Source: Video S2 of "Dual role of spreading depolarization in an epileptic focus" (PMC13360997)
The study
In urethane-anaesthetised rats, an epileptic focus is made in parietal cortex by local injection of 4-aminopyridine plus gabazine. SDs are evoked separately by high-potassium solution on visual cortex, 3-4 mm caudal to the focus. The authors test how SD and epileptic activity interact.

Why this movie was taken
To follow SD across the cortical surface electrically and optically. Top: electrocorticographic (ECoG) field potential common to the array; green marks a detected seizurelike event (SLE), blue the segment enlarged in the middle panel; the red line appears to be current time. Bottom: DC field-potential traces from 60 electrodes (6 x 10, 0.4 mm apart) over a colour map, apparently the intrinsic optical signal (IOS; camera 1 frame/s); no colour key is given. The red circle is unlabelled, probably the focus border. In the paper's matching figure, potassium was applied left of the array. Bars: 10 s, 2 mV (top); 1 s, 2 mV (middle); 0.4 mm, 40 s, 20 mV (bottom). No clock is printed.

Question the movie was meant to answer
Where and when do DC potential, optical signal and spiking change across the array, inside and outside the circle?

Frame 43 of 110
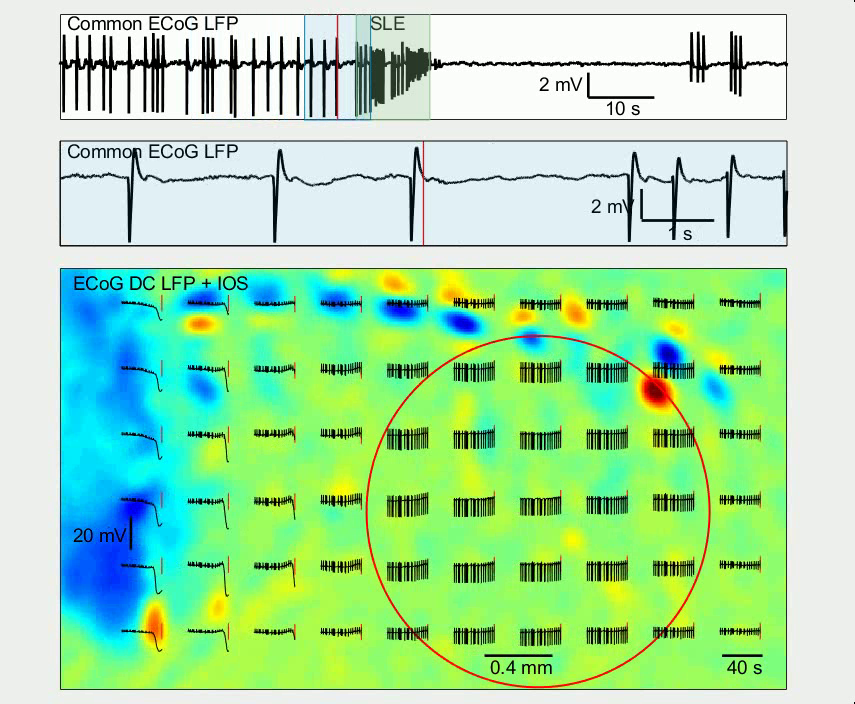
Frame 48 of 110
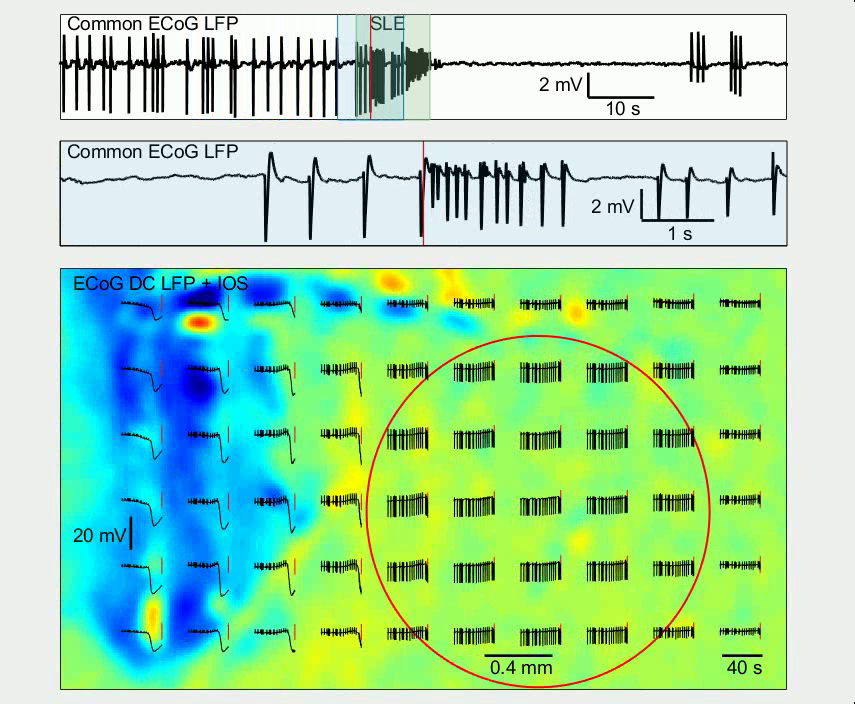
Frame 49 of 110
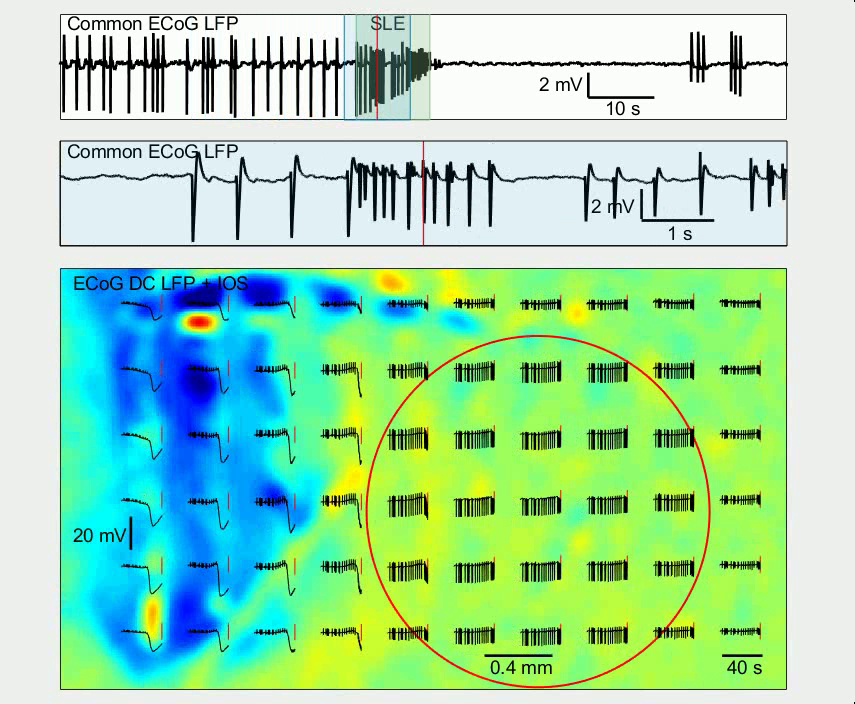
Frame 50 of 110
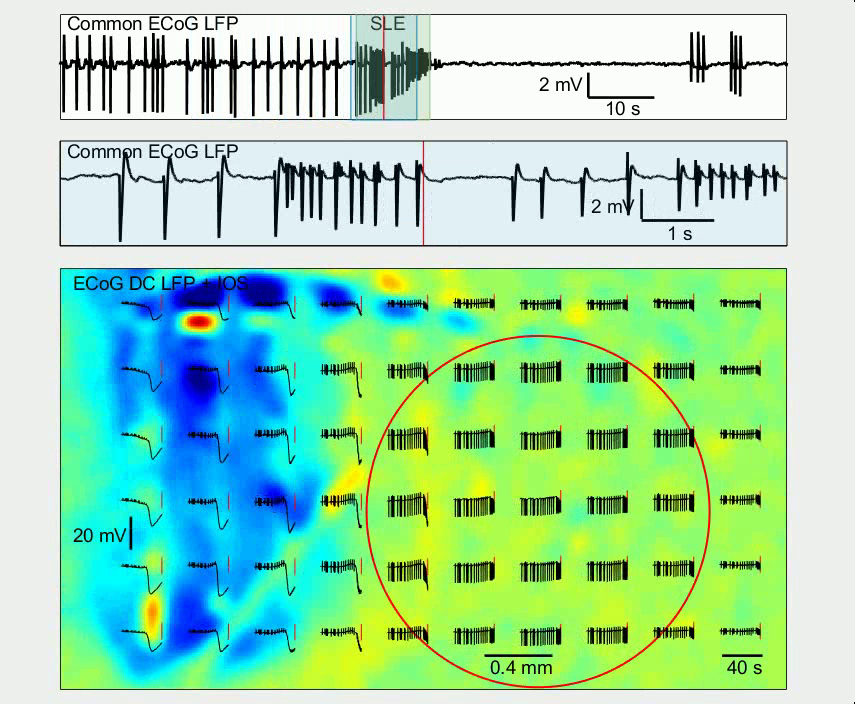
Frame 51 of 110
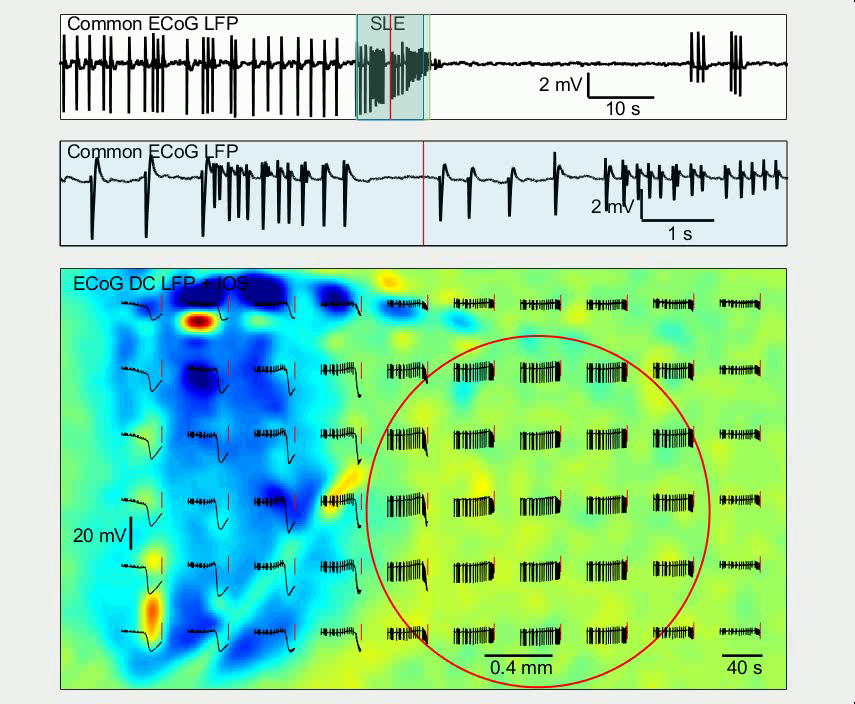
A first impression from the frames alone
Seizurelike event opens when SD reaches the focus border, while focal DC is still flat. Seen: the fourth column is about halfway down at about 45 s, when the event's first discharge fires. Focal DC is still flat or slightly positive, and the near strip slips only when the fast burst begins. Known: potassium and glutamate rise near an SD front, and neurons can fire faster just before block. Inference: SD may have two opposite effects on a focus, triggering a seizure at contact and then silencing it by invasion. One event cannot exclude coincidence.

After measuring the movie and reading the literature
Depolarization wave nearing an epileptic focus triggers seizure
A slow wave of brain-cell depolarization is followed by a seizure-like burst when it comes to the edge of an epileptic patch, and the patch falls silent as the wave moves in; this is the source paper's own main result.

Two tests the causal claim needs could not be run: a time-shuffled control, with only two independent extrinsic events in the movies, and potassium or glutamate at the border, which were not recorded. One measurement went against the stricter claim, and is given below.

The reader saw a seizurelike event open as a spreading depolarization reached the edge of an epileptic focus, and proposed that the wave first triggers and then silences the focus. In this movie's one event the core holds. The first discharge falls at frame time 45.82 and the dense burst starts at about 47.96. By then the wave has passed half depth at the third electrode column, while columns in the middle of the focus are flat or about 1 mV positive. The near strip begins to fall at, or about a second after, the dense burst.

One detail is wrong. The fourth column is at the foot of its shift at the first discharge, not half depolarized; half depth comes 1-2 s later. The printed 40 s bar also appears mis-scaled, without changing the order.

Video S4 gives the only independent extrinsic repeat. Its event also begins close to the border, but with the optical front already 0.3-0.4 mm inside, some 3-4 s after crossing. So onset within about half a millimetre of the border holds in 2 of 2 events, while onset before entry holds in 1 of 2; optical and electrical fronts are not strictly comparable. A wave born inside the focus in S4 is also accompanied by an event, so arrival from outside is not required. Videos S3 and S5 appear to replay the main event. S1, without a wave, shows none in about 110 s.

The interpretation is supported mainly by the paper's own data. Figure 2 plots what appears to be this event and pools 23 waves from seven rats: wave position at event onset, -1.07 mm from the focus centre, matches the border at -1.06 mm. About 80% of waves carry an event, and similar bursts were barely seen before. Probes show a travelling wave of excitation, with depolarization mostly preceding onset at the distal probe and following it at the focal one. Termination follows invasion of most of the focus. Potassium, firing and glutamate are offered as mechanism, not tested.

Of other papers opened, one shows the suppressing half in mouse neocortex and one shows bursts after depolarization in slices. Nothing here is new: it is the source paper's central claim, named in its title as a dual role.

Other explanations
1. Coincidence with a spontaneous SLE. Against: 23 pooled SDs and rare bursts before SD; 0 SLEs in S1. For: only 2 independent extrinsic events here, clustered interictal spikes, no shuffle. About 4%.

2. Potassium or excitation reaching the focus by a route other than the front, or a trigger that needs actual invasion of a rim of the focus rather than approach. For: S4, where the optical front is already inside; the endogenous SD, where optical change in the focus precedes the burst. Against: flat focal DC in S2 and onset position matching the border in the group. About 8%.

3. Display or timing artefact. The '40 s' bar is inconsistent, but spikes align with the traces to within about 1 s, so the order in S2 stands. About 2%.

4. SLE causes the SD. Against for this event: SD crosses columns 1-3 before the SLE. About 1%.

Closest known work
Nearest: PMC13360997 (opened), the source itself: same event, border test and mechanism. Nothing is left as new except a correction to the first reader's column-4 timing and one optical measurement of S4.

PMC8044138 (opened, passages): KCl-evoked SDs entering a 4AP, penicillin or bicuculline focus extinguish seizures; same invasion effect, no seizure onset at the border in the passages read.

PMC5605655 (opened, passages): SD-evoked ictal-like bursts in hippocampal slices, but in the repolarizing phase; cites spreading convulsions and Eickhoff 2014.

PMC13072004 (search abstract only): hyperactivity then depolarization block before SD, no focus. PMC10676372 (search abstract only): diverse activity changes during SD.

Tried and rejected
Front tracking in S3 by colour-bar inversion was contaminated by the red border and electrode ticks and gave no usable front (a check ran out of memory); only still panels were used. Half-times recomputed with the printed 40 s bar would put column 4 at 50.3-50.8, later than the single-frame readings of a check allow, and were rejected because traces scroll at about 1 px per frame. Rows 1 and 6 were partly spoiled by dark optical artefacts and the scale-bar label. The strict claim that SLE onset always precedes entry of the front was dropped after S4. Two literature searches returned little of direct relevance.

